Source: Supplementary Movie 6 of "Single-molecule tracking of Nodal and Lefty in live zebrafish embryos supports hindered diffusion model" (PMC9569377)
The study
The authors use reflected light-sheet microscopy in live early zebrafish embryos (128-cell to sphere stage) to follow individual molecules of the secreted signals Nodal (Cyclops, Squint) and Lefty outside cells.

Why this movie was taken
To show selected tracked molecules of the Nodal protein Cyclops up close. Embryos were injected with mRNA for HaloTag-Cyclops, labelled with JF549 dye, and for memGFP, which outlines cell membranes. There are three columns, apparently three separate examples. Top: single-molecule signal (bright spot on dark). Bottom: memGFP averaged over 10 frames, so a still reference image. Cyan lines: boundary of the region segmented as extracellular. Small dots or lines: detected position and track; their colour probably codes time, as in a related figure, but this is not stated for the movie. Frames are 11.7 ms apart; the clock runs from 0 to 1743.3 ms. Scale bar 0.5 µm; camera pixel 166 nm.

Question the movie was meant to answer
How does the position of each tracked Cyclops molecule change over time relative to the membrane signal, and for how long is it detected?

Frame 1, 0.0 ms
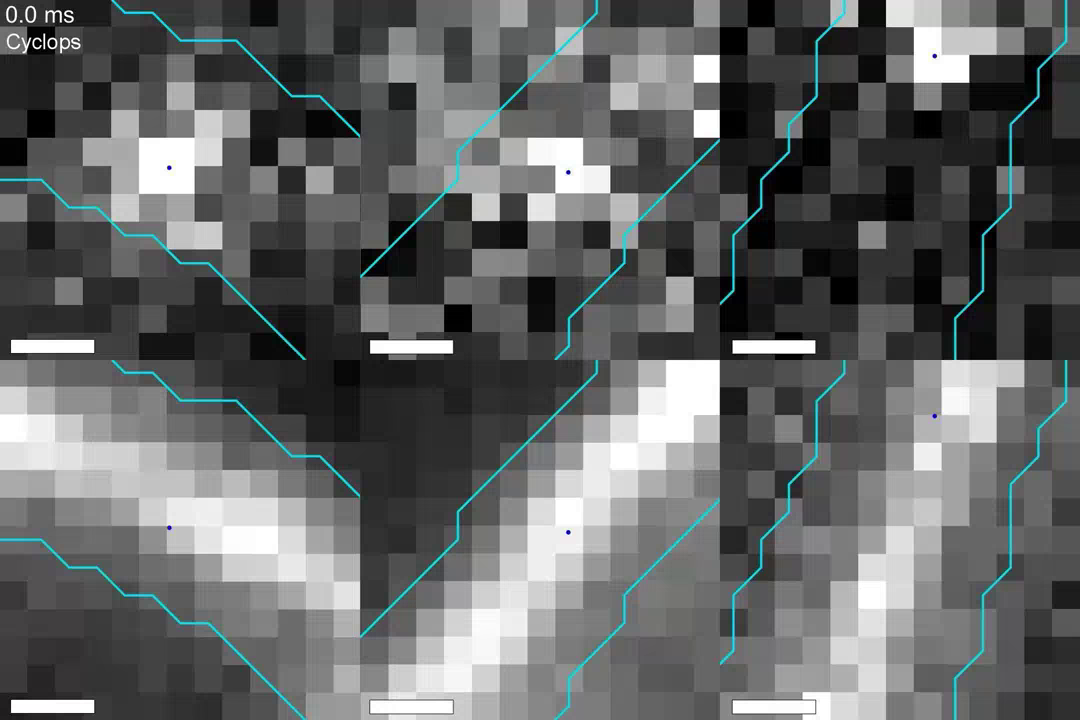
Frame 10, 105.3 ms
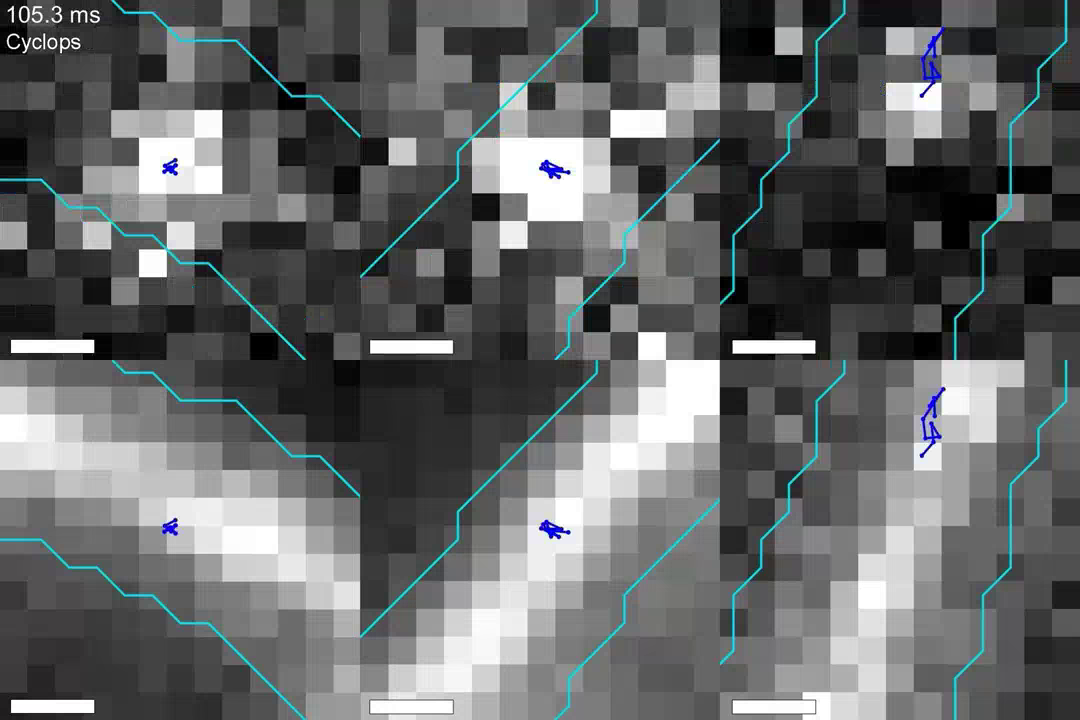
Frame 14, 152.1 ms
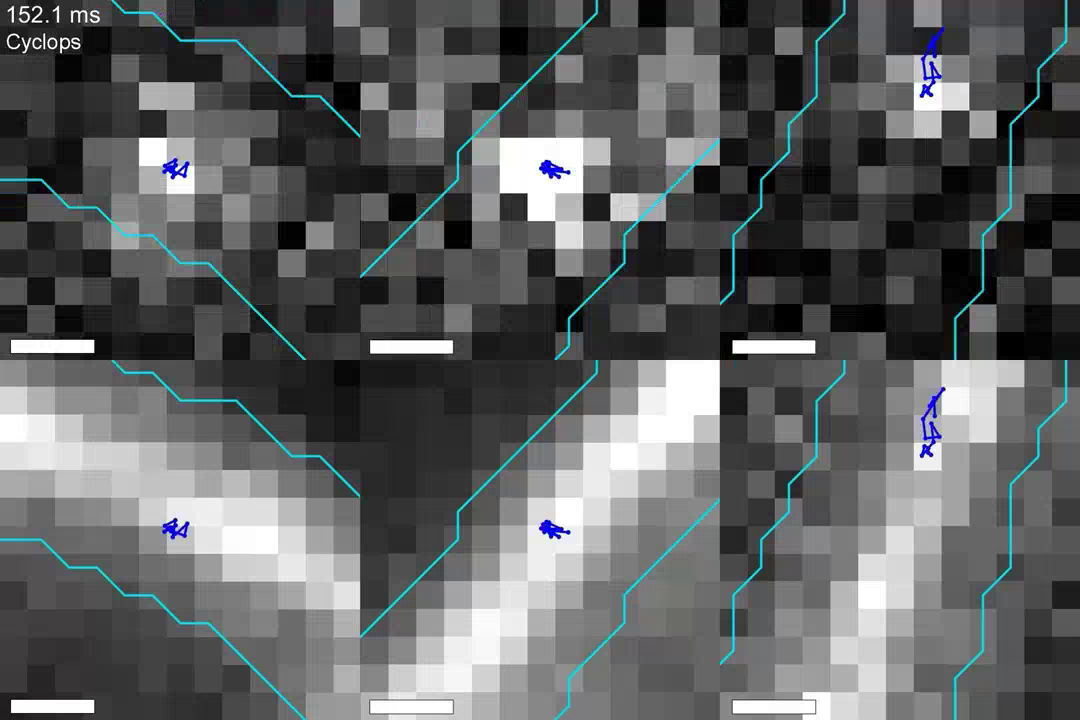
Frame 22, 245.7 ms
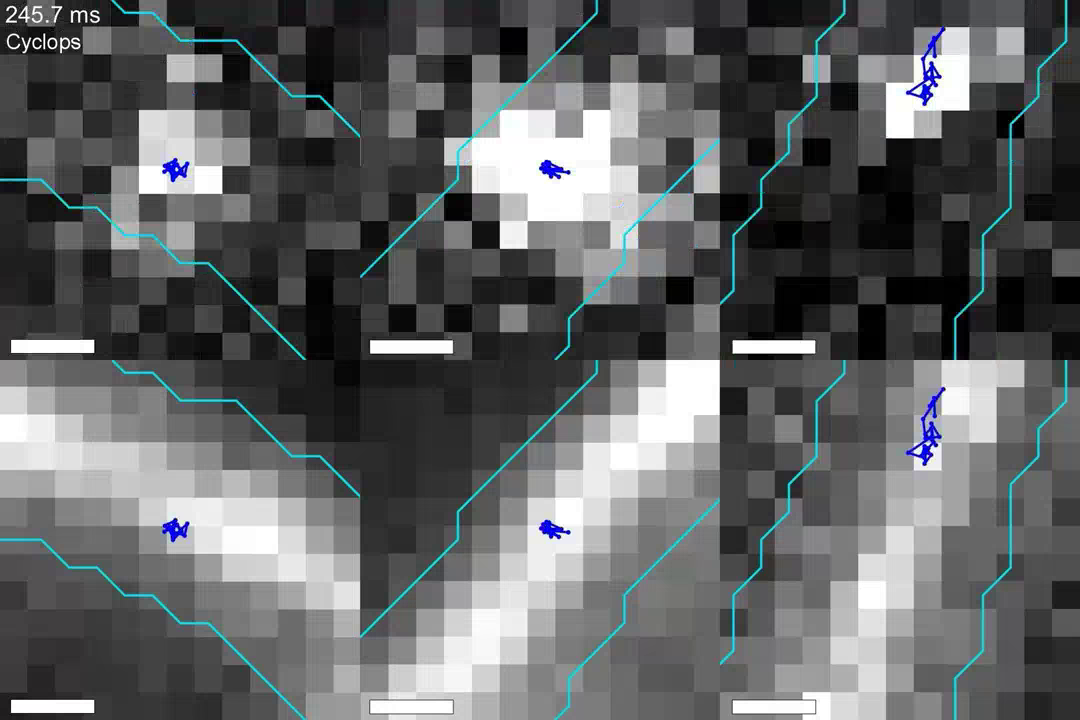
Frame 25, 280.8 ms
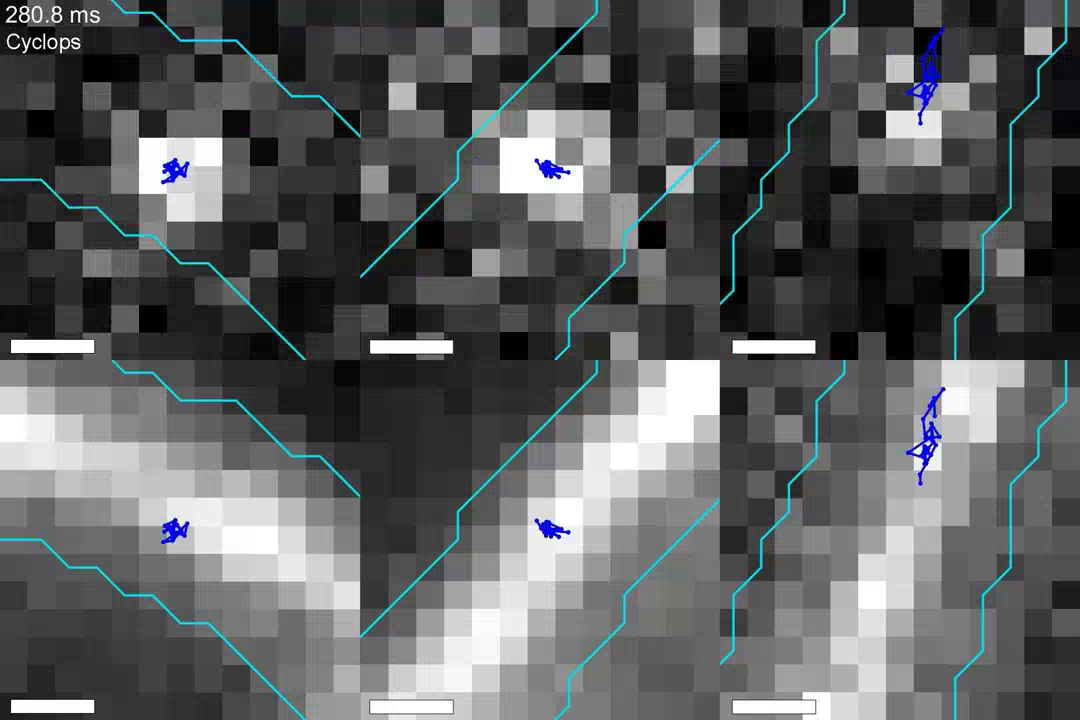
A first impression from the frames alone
One Cyclops molecule stays by the membrane for about 1.2 s yet wanders about 1.8 µm along it. Seen: the track runs back and forth over a long, narrow stretch of the memGFP band, reverses several times, and is lost by 1182 ms. The other two examples stay within about 0.25 µm for 1.5 s or more. Established (cited in notes): free Nodal diffuses at about 60 µm²/s, so a mobility of about 0.4-0.5 µm²/s is over a hundredfold slower. Inference: this is neither free nor immobile ligand. It may be Cyclops carried on a laterally mobile receptor, co-receptor or proteoglycan, or rapidly rebinding within the cleft. A carried ligand could scan a cell surface while still counting as bound, so membrane association need not mean the ligand stops spreading.

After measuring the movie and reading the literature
Bound Nodal molecule slides along membrane: already reported
One of three labelled Cyclops (Nodal) molecules shown really does wander about 1.7-1.8 µm back and forth along a cell-cell border in 1.2 s while staying in the membrane band, but the source paper already describes this movement, fits this very track and suggests the same receptor-carried explanation.

The finding is real, and it is the paper's own result. In 1 of the 3 examples in Supplementary Movie 6, a Cyclops molecule stays in the memGFP band for 101 frames (1.17 s) and moves back and forth along it. Relocalising the spot from the pixels gave a range of 1.72 µm along the band and 0.26 µm across, 0.16 pixel (median) from the published track. A kymograph shows one continuous streak with several reversals. The other two stay within about 0.27 µm for 131 and 146 frames, with D near 0.001 µm²/s.

The motion is nearly Brownian. The two-dimensional fit gives D = 0.27 µm²/s; along the edge-on membrane it is 0.53, with 0.44 and 0.47 in the two halves. One track fixes this only to a factor of about two. Free ligand would step about 0.9 µm per frame. No second spot appeared in 101 frames, although the test finds only about half of added spots. All three Squint molecules in Movie 7 move, two strictly along the band. Wide-field Cyclops and Lefty2 movies gave no comparable track and were too sparse to decide.

The best explanation is ligand held on a laterally mobile membrane partner. That is inference: nothing here labels or removes a partner. Repeated rebinding or unspecific retention in the cleft remains the main rival. Secreted HaloTag also has a slow interface component, and its jumps also run along the interfaces, though its events are shorter. The authors told reviewers that single binding events cannot be assigned. 'Neither free nor immobile' is supported for this molecule; carrier identity and surface scanning are untested.

The paper states that some bound Cyclops and Squint diffuse slowly along the membrane, perhaps as morphogen-receptor complexes, and cites this movie. Supplementary Fig. 7a plots this very track, D = 0.25; Fig. 4b and 4f show similar kymographs and hundreds of tracks. Membrane-bound single Hedgehog molecules at about 0.2 µm²/s are also published.

One narrow technical point remains. With the paper's linking radii, a molecule this mobile would be lost in about half of one-second intervals if unconfined, but only 16-37% if confined to 1-1.8 µm. The 16 s residence time may therefore favour immobile Cyclops. This is a calculation from one track and needs the full tracks split by mobility.

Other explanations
1) Rapid rebinding or unspecific retention in the narrow cleft: about 20%. For: authors admit it; sec-Halo slow fraction and along-interface jumps. Against: steady slow mobility for 1.2 s with no free-like step; sec-Halo events are shorter, about 1% surviving at 0.5-0.6 s versus about 1.2 s for Cyclops. The track lasts about as long as the longest 1% of Cyclops events. 2) Track stitched from several molecules: about 4%. Against: continuous streak, second spot in 0 of 101 frames. The test has half sensitivity and cannot exclude one molecule replacing another at the same place. 3) Vesicle or secretory carrier just inside the membrane: about 5%, inference; exponent 0.89 shows no directed run. Not tested. 4) Drift or membrane motion: about 1%; memGFP is a still average so this cannot be checked directly, but 1.7 µm with reversals is implausible. 5) Free diffusion: excluded by step size.

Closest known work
PMC9569377 (opened; source): same track, same observation, similar D, same receptor-complex idea. What is left: the factor of two from edge-on viewing, and the surface-scanning suggestion, which is untested. PMC11388384 (opened; Hedgehog, 2024) is the nearest independent paper: single SHH-Halo molecules in ~20, ~1, ~0.2 and <0.1 µm²/s populations, membrane-bound ones still move and exchange with free ones; different ligand, cultured cells and limb explant. PMC4887204 (opened; Nodal FCS/FCCS, 2016): free D 60 µm²/s, Acvr2b Kd 124 nM (Cyclops), 65 nM (Squint); no single tracks in passages read. PMC11615292 (opened; parathyroid hormone, 2024): ligand lateral diffusion at the cell surface in culture. PMC8139832 (not opened; search abstract only): most Wnt8 is bound to cell surfaces.

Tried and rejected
Repeated or spliced frames: none. Drawn track versus real spot: agrees. First second-spot search failed its blank control; a band-limited version with positive control found none, at about 50% sensitivity. Wide-field Cyclops and Lefty2: no comparable track, not decisive. First loss calculation ignored motion blur and was replaced by a check. First script failed on an import. The reader's 'over a hundredfold slower' uses the FCS free value of 60; against the paper's interface D3 of 17 it is about 30-fold along the band. 'About 0.4-0.5' agrees with the 1-D estimate (0.44-0.53); the paper's 2-D value is 0.25.

